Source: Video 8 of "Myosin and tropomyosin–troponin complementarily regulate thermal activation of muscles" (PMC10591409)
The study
The authors use an infrared laser to warm muscle proteins locally under the microscope, and test how temperature affects the interaction of myosin with thin filaments, comparing fast skeletal and cardiac proteins with and without calcium.

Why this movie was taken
It is one protein combination in a cell-free in vitro motility assay. Cardiac thin filaments, rebuilt from rabbit skeletal actin, human α-tropomyosin and bovine cardiac troponin, lie on a coverslip coated with porcine β-cardiac myosin. The solution is relaxing (pCa 9, essentially no calcium) and contains ATP. White lines are the filaments, labelled with rhodamine-phalloidin on actin; the myosin is not labelled. Temperature before heating is 23°C. The laser is focused at a point marked by a yellow circle, at the high heating level; the stated rise is 17, 16 and 14°C at 10, 30 and 50 µm from it. Heating lasts 10 s in this type of experiment. Single panel, 30 frames per second, clock in seconds at top left. Scale bar 10 µm.

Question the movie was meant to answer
Does local heating affect the movement of cardiac thin filaments on β-cardiac myosin without calcium, and if so, how, when and where?

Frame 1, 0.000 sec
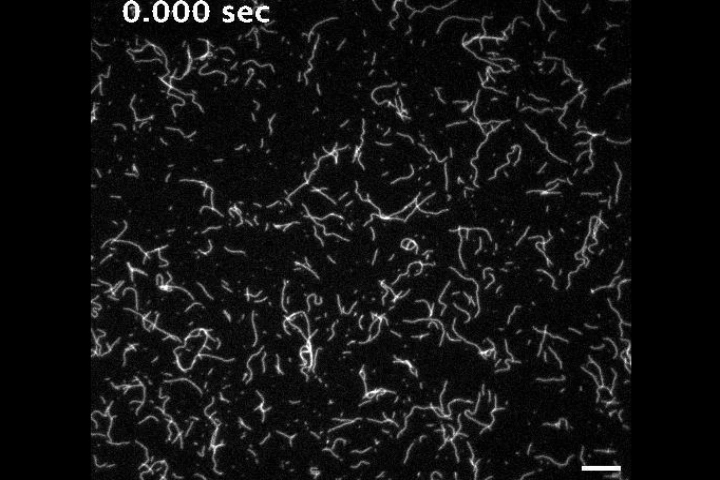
The system is the contractile pair of heart muscle reduced to its proteins: β-cardiac myosin fixed to glass, and thin filaments of actin carrying tropomyosin and cardiac troponin. Myosin hydrolyses ATP and, with each power stroke, pushes a filament along the surface. Tropomyosin and troponin gate that step. At pCa 9, troponin C's regulatory site is empty, so troponin I holds tropomyosin over most of actin's strong myosin-binding sites and ATP alone should not drive sliding. In heart cells, calcium release normally opens this gate. The experiment asks whether warmth can do so without calcium, since the gate is a thermal equilibrium between blocked and open positions and the myosin cycle also speeds up with temperature.

At 23°C, with no laser mark yet showing, the filaments should be switched off. Rhodamine-phalloidin on actin shows them spread across the surface, from fragments of a micrometre or so to strands well over 10 µm, some crossed, looped or bundled. Their sharp outlines along the whole length suggest that they are held close to the myosin-coated glass, probably by weak or sparse head attachments, rather than drifting in solution. This fits a relaxed state, but a single frame cannot show whether any filament slides; the next frames before heating must supply that baseline.

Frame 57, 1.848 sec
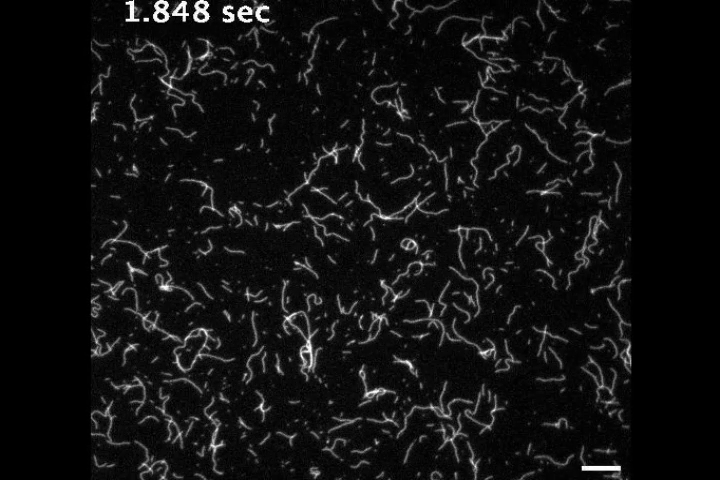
The thin filaments stay switched off at 23°C. Over about 1.8 s, with no laser mark showing, neither the long strands nor the short fragments slide visibly along their axes, and loops and free ends keep their shapes. This supplies the baseline the first note lacked. In other assays, β-cardiac myosin near this temperature moves calcium-activated filaments at several tenths of a micrometre per second or more, which should give a visible shift here. Sustained sliding at that rate is therefore absent, though very slow creep cannot be excluded.

The filaments also do not visibly wriggle or drift away, which supports the idea that they are tethered to the surface. Blocked regulatory sites probably leave too few myosin heads making productive strokes. Immobility alone, however, cannot separate this from filaments held by damaged, ATP-insensitive heads; whether the same filaments start moving when warmed will help to distinguish the two.

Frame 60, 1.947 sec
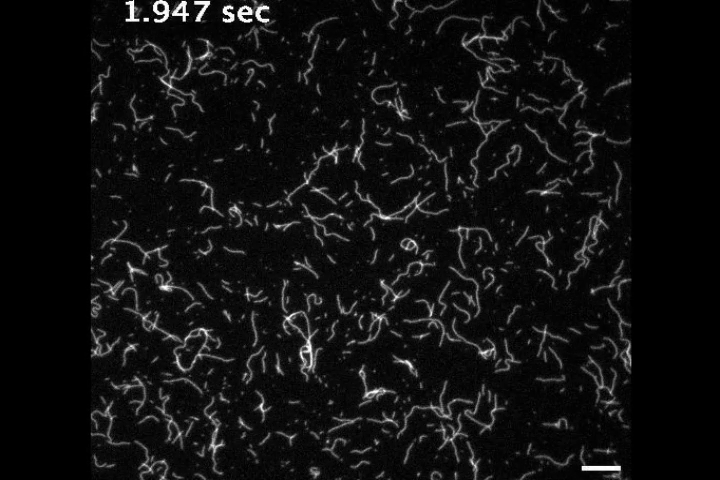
The thin filaments remain switched off at 23°C. In this further 0.1 s, still with no laser mark, loops, crossings and free ends all keep their places and shapes, so the calcium-free gate shows no sign of opening.

The interval adds little by itself. Even fully activated filaments on β-cardiac myosin, at the several tenths of a micrometre per second seen in other assays near this temperature, would advance less than about 0.1 µm in this time, too little to see here. Its value is to extend the resting baseline to about 1.95 s, and to show no abrupt jump, detachment or breakage of filaments. The question of whether regulation or damaged heads hold the filaments still remains open until they are warmed.

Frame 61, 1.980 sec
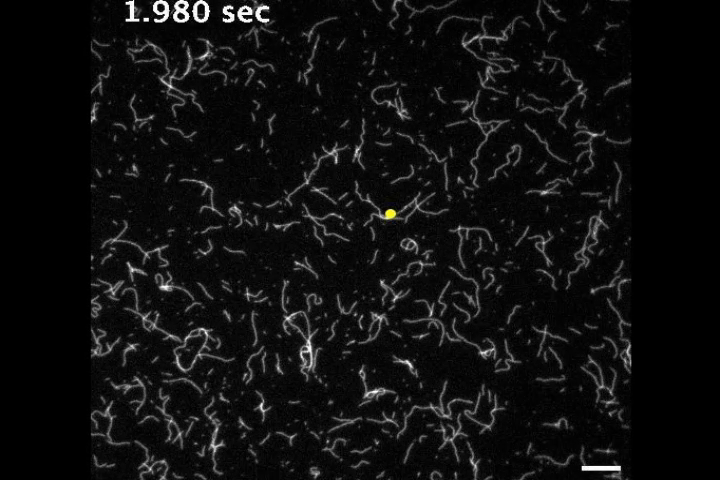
The thin filaments have just received their thermal stimulus: the laser marker appears between 1.947 and 1.980 s, but no filament has visibly moved yet. The rhodamine-labelled actin dims across the whole field in this one frame, by nearly a fifth within 10 µm of the focus but by less than a tenth beyond 60 µm, with positions and shapes kept. Rhodamine fluoresces less when warm, and a step graded with distance fits local heating rather than loss of actin.

If the stated rise is reached, proteins should be at about 40°C at 10 µm from the focus and 37°C at 50 µm, a radius that covers about half the field; whether the rise is already complete in one frame is unclear. Warmth should speed the myosin cycle and may shift tropomyosin away from its blocking position, but neither is shown here. Even sliding at 2–3 µm/s would cover at most about 0.1 µm in one frame, so stillness now does not mean that the gate stays closed.

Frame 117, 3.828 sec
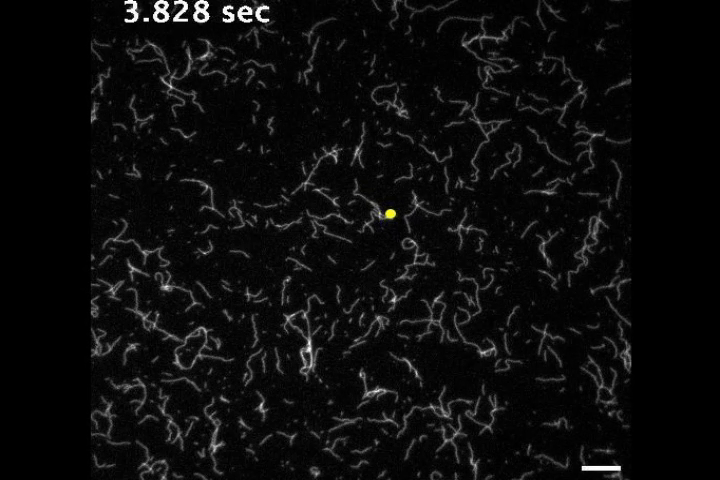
Warming has made many cardiac thin filaments start sliding on β-cardiac myosin without added calcium. The response builds rather than switching on at once: small displacements appear within about 0.6 s of heating and clear ones by about 0.9 s. Near the focus, and out to roughly 30–40 µm, filaments advance along their axes in different directions, so their bends and crossings rearrange; one below the focus gains about 3 µm, or roughly 1–2 µm/s. Of the short filaments 20–40 µm away, fewer than one in ten moves faster than 0.6 µm/s in the first second, but about a third do by now. Fluid flow or drift would carry them together, so this is myosin-driven. Many distant filaments, like the large loop toward the lower left, hardly move.

Part of the lag is probably the warming itself, since the actin label near the focus goes on dimming for about 0.3 s. Heat probably destabilises the blocked tropomyosin–troponin state, letting heads bind and cycle faster; bound heads may then help hold the gate open. Faster cycling alone cannot be excluded. These movers were not locked by ATP-insensitive heads, although such heads may still hold some others.

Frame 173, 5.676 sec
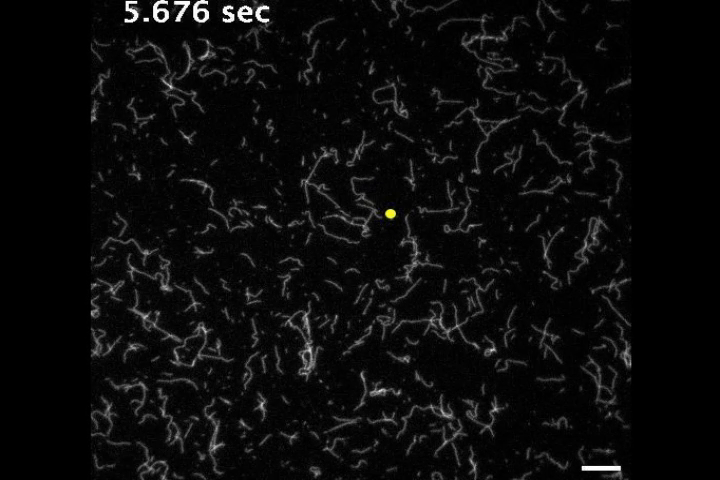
Continued warming recruits more thin filaments without calcium, one after another, and myosin keeps transporting those already moving about 3.7 s into heating. Among short filaments 20–40 µm from the focus, more than half now exceed 0.6 µm/s. Some that had stood still for 2–3 s of heating, about 33–37 µm away, start abruptly and then run at about 2 µm/s, while neighbours at the same distance stay put. The label's heat dimming had mostly levelled off before these late starts, so they probably reflect chance, cooperative opening of each filament or release from a held point, rather than late arrival of heat.

Near the focus, filaments travel along their own axes in different directions, many at roughly 1–2 µm/s. Some follow curved paths: the small loop just below the focus straightens out as its filament runs on. Others bend sharply while part of them stays put, probably because heads push one stretch while another is held.

The response is also spreading outward: the large loop toward the lower left, about 60 µm away, now changes shape, although some distant tangles barely move. Sustained motion argues against a brief heating jolt and against rapid heat inactivation of myosin, but does not separate gate opening from faster cycling.

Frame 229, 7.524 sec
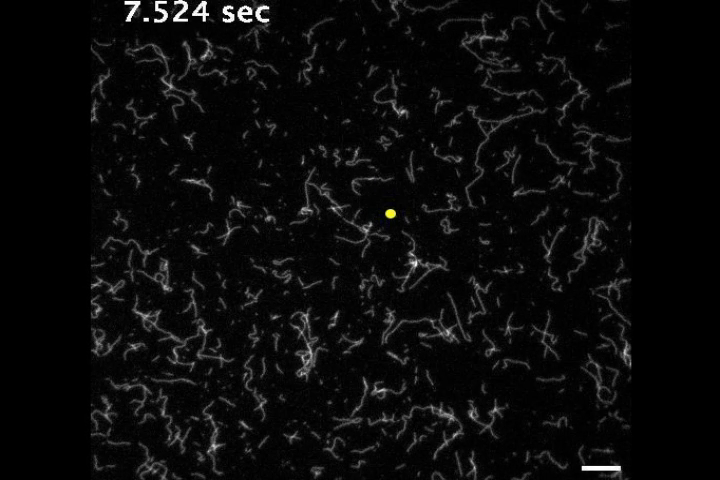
Cardiac thin filaments are still switched on without calcium about 5.5 s into heating, and β-cardiac myosin is still working, but sliding is now visibly damaging some of them. Above and to the left of the focus, a hooked filament advances along its own axis while its bend unwinds behind. Its leading end gains roughly 5 µm, suggesting 2–3 µm/s, although straightening may add to this. A bent filament nearby loses its outer stretch, leaving a row of short, wavy pieces, so it appears to have broken.

Breakage probably occurs when active heads push one segment against another that is stuck or slowed, buckling the actin until it snaps. Light damage to rhodamine-labelled actin could contribute. Below the focus, filaments run into a crossing and gather in a brighter knot, probably snagging on one another.

The lower-left loop, about 60 µm away, opens further, whereas tangles in the far corners hardly change. Continued, locally directed motion without obvious slowing argues that the warmed state stays active while heat is applied; reversal on cooling remains untested.

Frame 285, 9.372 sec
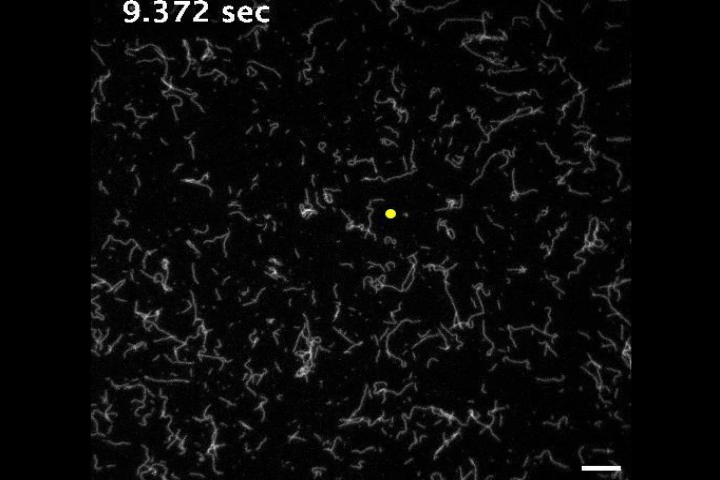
About 7.4 s into heating, β-cardiac myosin is still driving the thin filaments without calcium, with no sign of fading. Just above the focus, the formerly hooked filament gains about 3 µm at its leading end in the first 0.8 s, or roughly 3–4 µm/s, then meets a neighbour, nearly stalls and forms an L shape with it. The curled tail left at its other end separates as a short piece, probably because the pull of the straight part snapped the bend.

Contacts between filaments now seem to govern much of the local motion. The bright knot below the focus loosens as its strands slide apart, so that snag was temporary; one of those strands runs into a group of short wavy filaments about 10 µm to its left, where a new cluster begins. Left of the focus, a long filament shortens into a crumpled cluster with separate pieces nearby, probably because heads keep pushing it against a held point until it buckles or breaks.

A loop roughly 70 µm away, toward the lower right, also opens, while upper-left tangles at similar distance change little. Temperature alone therefore does not decide who moves; crosslinks or damaged heads probably restrain some filaments.

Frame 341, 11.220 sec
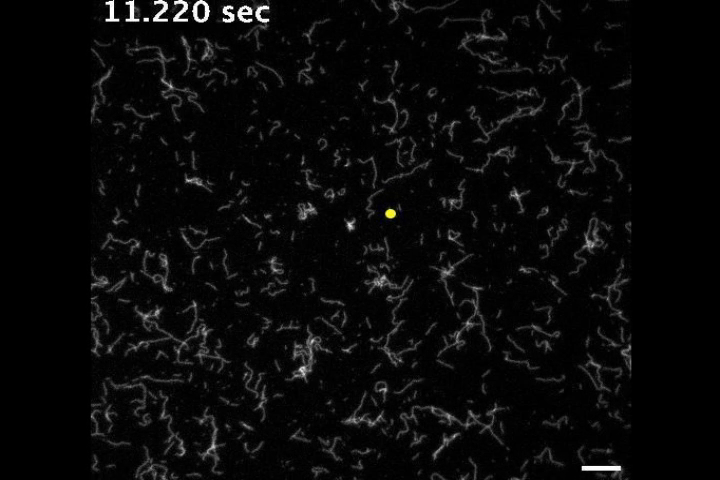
Β-cardiac myosin is still driving calcium-free thin filaments about 9.2 s into heating, but more of their motion now ends in tangling or breakage. Just left of the focus, a wavy filament runs past it, then separates into shorter pieces by about 10.5 s. A neighbouring tangle contracts into a compact knot by about 10.3 s, and its body then stays in place. Below the focus, the short wavy filaments and the strand that had reached them bunch into a dense cluster; it lies about 10 µm from the earlier snag, so it is a new jam rather than the old one gathering again.

Heads probably keep pushing trailing stretches into a held point, so sliding becomes coiling and bending strain. Actin filaments snap when bent sharply, though light damage may help. Not every junction jams: about 30 µm to the right, the upright arm of an L-shaped filament runs down through its corner at roughly 2–3 µm/s and comes out on the far side.

Continuing activation is also clear above the focus, where the stalled filament frees itself and advances about 3 µm. Upper-left tangles reshape only slowly. The laser mark remains, so reversal on cooling is still untested.

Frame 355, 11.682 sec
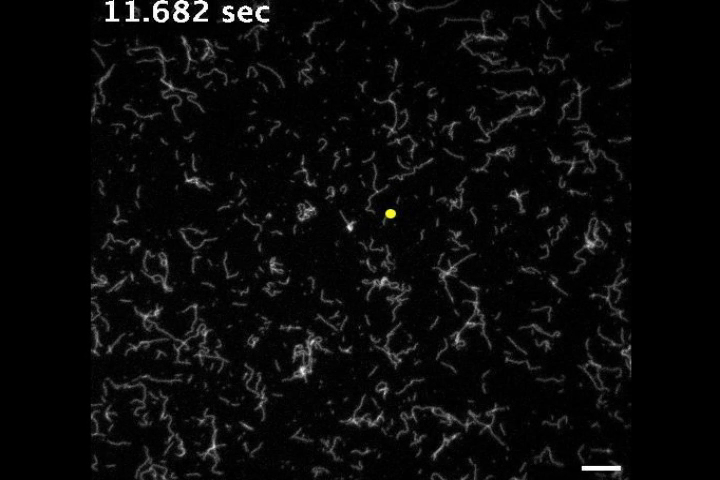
Β-cardiac myosin is still moving calcium-free thin filaments about 9.7 s into heating, and the interval shows that a jam need not be an end state. From the compact knot just left of the focus, a short protruding end grows into a straight filament, gaining about 2.4 µm in under half a second while the knot's body stays where it was. Heads near it probably pull a free end out of the tangle. Straightening may add to the apparent speed of about 5 µm/s, which is among the fastest in the movie.

Just above the focus, a bent filament runs down until it meets a wavy one, and its side arm appears to be left behind as a short piece, probably by breakage. The cluster below the focus partly unravels, its strands spreading sideways around a dense core. Upper-left tangles barely change in this short time. The marker is still on, so whether cooling closes the gate remains untested.

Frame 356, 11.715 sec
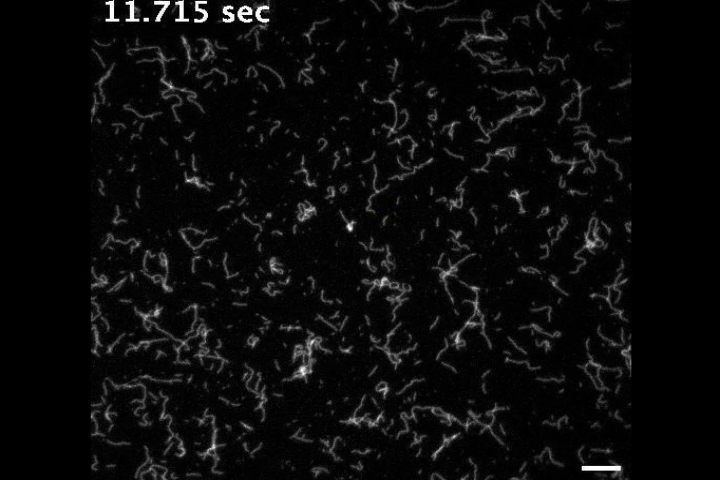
The thin filaments have just lost their heat: the laser mark disappears between 11.682 and 11.715 s, after about 9.7 s of warming. Filaments keep their positions and shapes while their label brightens across the whole field, by about an eighth near the focus and by somewhat less than a tenth beyond 70 µm; a similar step had already begun in the last marked frame, so the laser probably went off during it. This mirrors the dimming at heating onset, including its decline with distance, so rhodamine is most probably recovering its fluorescence as the proteins cool.

Much of the temperature rise therefore seems to be lost within a frame or two. That should slow myosin cycling and favour tropomyosin's return to its blocking position. Whether sliding has stopped cannot be judged yet: even at 4–6 µm/s, a filament would advance only about 0.1–0.2 µm in this interval.

The next second is the test. A prompt stop would indicate reversible thermal activation, whereas continued sliding would suggest that bound heads hold the gate open. The knots and fragments remain as marks of the earlier motion.

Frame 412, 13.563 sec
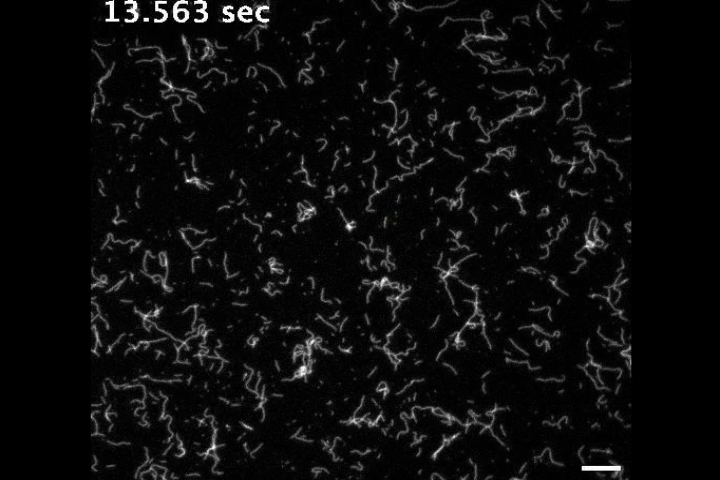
The thin filaments have switched off again: with the heat gone, β-cardiac myosin no longer drives visible sustained sliding. The stop comes within about 0.1 s, and over the whole 1.85 s the filament above the focus and the long strands and fragments around it keep their places, although 1–2 µm/s would have carried them 2–4 µm. Any bound heads therefore do not hold the gate open for long. The label goes on brightening slowly for about a second, so sliding may have ended while the proteins were still cooling through intermediate temperatures. Only slight adjustments appear, in the tangle below the focus and in a few small loops, perhaps as strained or loosely held stretches relax.

In another assay, similar cardiac filaments activated by calcium slid on cardiac myosin at about 1.2 µm/s at 24°C (PMC7179743), so a near-complete stop favours tropomyosin–troponin closing the gate over slower cycling alone. It also argues against lasting loss of these regulatory proteins, since bare actin should keep sliding; brief, local loosening while hot cannot be excluded. The activation is thus reversible, but the knots and fragments remain: cooling restores the off state, not the original arrangement.

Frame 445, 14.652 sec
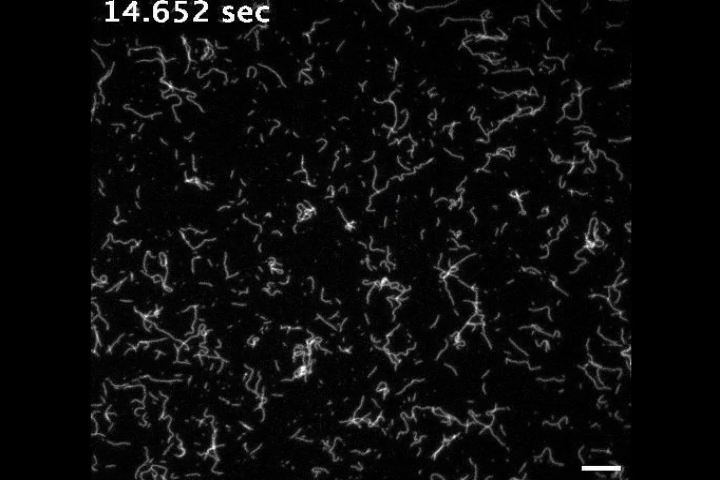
The thin filaments stay switched off, now about 2.9 s after the laser mark vanished. Over this 1.1 s, the long filament above the focus, the compact knots and the short fragments all keep their places and shapes. The slight adjustments in the tangle below the focus have also died away, which fits brief relaxation of strained filaments rather than lingering myosin drive.

Cooling has therefore restored a lasting off state, probably with tropomyosin back over most strong myosin-binding sites, although very slow creep cannot be excluded. Even small fragments do not drift off, so sparse or weak head attachments probably still hold them to the surface.

Immobility alone could also come from heat-damaged heads acting as anchors, but the filaments were still sliding until heating ended, so damage taking over just then seems unlikely. A second heating, not shown, would test whether the same filaments can be reactivated.

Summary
Myosin uses ATP to push thin filaments, while tropomyosin and troponin gate its access to actin. Without calcium, the gate should mostly be closed. From 0 to 1.947 s, at 23°C, the filaments showed no visible sliding. Heating began by 1.980 s, when the label dimmed across the field, most strongly near the focus, probably because warm rhodamine fluoresces less. Small displacements followed within about 0.6 s and clear ones by 0.9 s. Filaments were then recruited one after another over several seconds and slid in different directions, many at roughly 1–2 µm/s and the fastest at about 4–6 µm/s. Motion did not fade until the laser mark vanished between 11.682 and 11.715 s, while filaments coiled, jammed and apparently broke. Sliding stopped within about 0.1 s. Apart from brief relaxation of a few tangles and loops, the filaments then kept their places to 14.652 s. Heat probably shifted the gate toward open and sped up myosin cycling; cooling restored the off state, but not the original arrangement.

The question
Yes. Local heating starts calcium-free sliding of cardiac thin filaments on β-cardiac myosin, and cooling stops it. The movie answers "whether" and "when" clearly: filaments match between 0.000 and 1.980 s, are rearranged at 7.524 and 11.682 s, and largely keep their final arrangement at 14.652 s. "Where" is graded: late in heating nearly all short filaments within 20 µm of the focus exceed 0.6 µm/s, about two thirds at 20–40 µm and about a third at 40–60 µm; some filaments 60–70 µm away, beyond the stated temperature calibration, also change shape. Such a fall over only a few degrees suggests a steep temperature dependence, as reported before: similar filaments on cardiac myosin without calcium went from no sliding at 24°C to about 3.4 µm/s near 40°C (PMC7179743). "How" is answered only partly: near-complete stopping at 23°C favours thermal opening of the gate over faster cycling alone, but tropomyosin's position is not seen, and this movie has no calcium-activated or regulatory-protein-free control.

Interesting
1. The warm state switches off within about 0.1 s of cooling. In the study's companion movie of cardiac thin filaments on fast skeletal myosin, sliding instead slows but continues for more than a second after heating. How long activation outlasts the heat may therefore depend on the motor, with β-cardiac heads probably not holding the gate open at 23°C. The stop is certain; the mechanism is moderately likely, as the companion movie was heated for only about 2 s and showed some motion beforehand. Graded cooling and varied ATP or myosin density would test it.

2. Filaments at similar distances respond differently: some 30–40 µm away start within the first second or so, some stand still for 2–3 s and then run at about 2 µm/s, and some hardly move. The label's heat dimming mostly levels off within the first second, so late heat is an unlikely cause. Cooperative opening of each filament, crosslinks, damaged heads or uneven troponin occupancy could explain it. The difference is clear; its cause is uncertain. Repeated heating of the same filaments, labelled troponin and removal of inactive myosin would separate these explanations.

3. Sliding filaments gather into knots and appear to fragment, as left of the focus by 11.682 s, yet some jams loosen again and filaments can emerge from them. Heads may buckle actin against held points. Tangling is clear; breakage by myosin force is moderately likely, since photodamage could contribute. Test with heating without ATP, lower excitation light and oxygen scavengers, measuring filament lengths before and after.

